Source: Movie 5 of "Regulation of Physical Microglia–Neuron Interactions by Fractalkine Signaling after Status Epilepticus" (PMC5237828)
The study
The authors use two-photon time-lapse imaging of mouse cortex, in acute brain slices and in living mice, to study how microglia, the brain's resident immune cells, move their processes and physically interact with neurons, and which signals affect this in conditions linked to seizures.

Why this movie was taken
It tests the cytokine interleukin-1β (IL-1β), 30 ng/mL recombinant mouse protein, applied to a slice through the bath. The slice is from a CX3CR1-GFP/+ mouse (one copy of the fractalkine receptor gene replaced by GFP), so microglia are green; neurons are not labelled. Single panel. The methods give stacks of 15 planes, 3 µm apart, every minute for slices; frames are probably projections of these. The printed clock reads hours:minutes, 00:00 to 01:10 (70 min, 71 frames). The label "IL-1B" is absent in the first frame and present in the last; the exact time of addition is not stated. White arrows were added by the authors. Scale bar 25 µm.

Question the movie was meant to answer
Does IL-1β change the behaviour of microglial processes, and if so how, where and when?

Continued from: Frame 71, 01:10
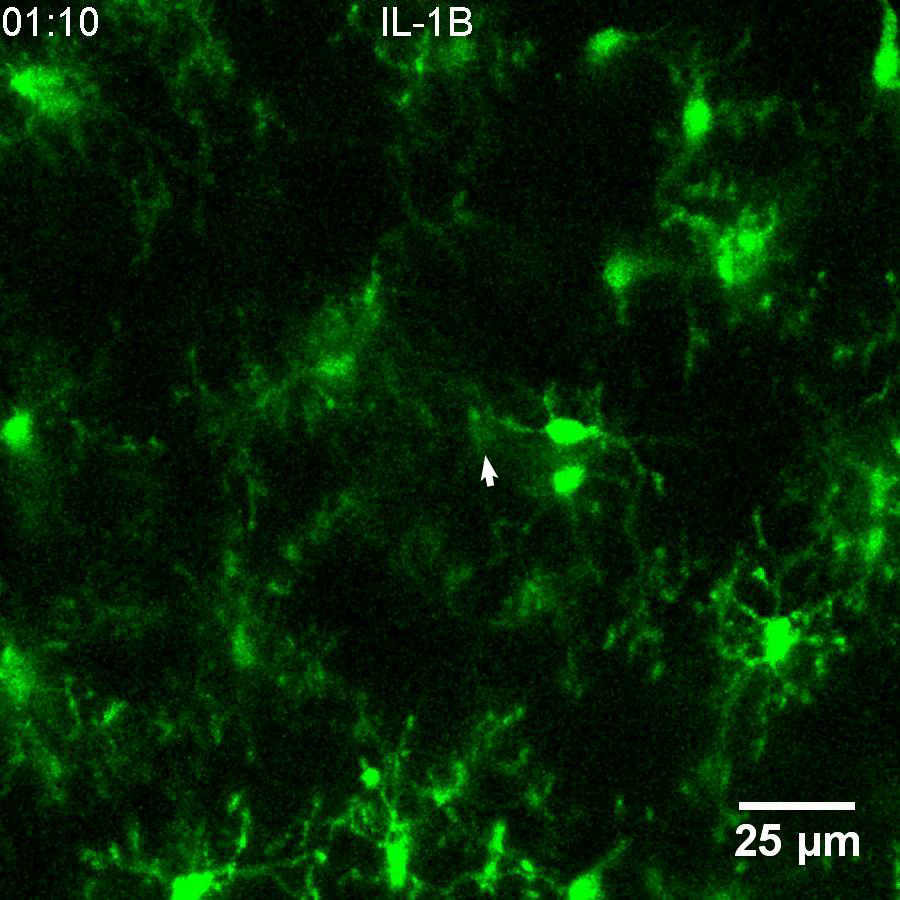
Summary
Microglia survey cortex by extending and retracting actin-driven processes from nearly stationary somata; in other work P2Y12 steers these processes along ATP/ADP gradients (PMC6700820). From 00:00 to 00:30, before the IL-1β label, these cells remodelled continuously with no shared target: the lower-right cell lost and gained branches within minutes, and a ring-like process closed at 00:27 and had opened by 00:30. IL-1β was labelled from 00:31, with no immediate change. Three directed gatherings of fine processes then followed, each a front advancing at about 2 µm/min and ending at a site the authors marked. Below the central pair, a spot was distinct by 00:42, bright from 00:44 to 00:53, then halved but persisted as a diffuse patch. At lower left, a diffuse sheet advanced from 00:42, gathered by 00:49 to 00:52, and dispersed by about 01:03. Beside the central pair, a sheet set out at about 01:00 and gathered at 01:08, remaining at 01:10. Identified somata stayed put and most arbors stayed ramified. Gradual depth shift changed which branches were visible.

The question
The movie answers partly. IL-1β is followed by local, directed process convergence: the first front moves about 8 minutes after the label and its spot is distinct at 11 minutes, the second starts at about 11 minutes, and the third at about 29 minutes. The travelling fronts are hard to explain by defocus, and resemble the fan-to-point gathering in the authors' glutamate-treated slice. No comparable sweep was evident at baseline. However, baseline was shorter and its denser mesh and drift could hide one, individual tips and the number of contributing cells are unresolved, and there is no vehicle-treated slice, so cause is not established. IL-1β could act on microglia or through other cells; in stroke, deleting its receptor from neurons altered microglia-neuron interactions (PMC6363965). The movie shows no slice-wide migration, soma movement or loss of ramification within 39 minutes.

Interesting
1. A bulb above the lower-right soma, compact from 00:33, is still there at 00:54 and 01:10, after its branch briefly lengthened near 01:01, while nearby branches turned over. It could be a stable contact with a neuron or a phagocytic ending. I am fairly sure it persists, but unsure what it is. Labelling neurons and phagosomes (CD68) would test this.

2. The central pair has two somata only about 10 µm apart, unlike the wider spacing of most cells, and two of the three gatherings form beside it. They may be recent daughters, or lie at different depths and only look close in projection. The proximity is clear, the cause unknown. Full stacks and EdU or Ki67 labelling would separate these.

3. A two-lobed GFP body at upper right grows from about 16 µm² at 00:28 to about 140 µm² at 01:10 without moving, and the authors did not mark it. A deeper microglial cell rising into the volume is likeliest, because it was faintly present before IL-1β; processes slowly piling onto a dying cell would be more interesting. Confidence is low. A nuclear label and full stacks would decide.

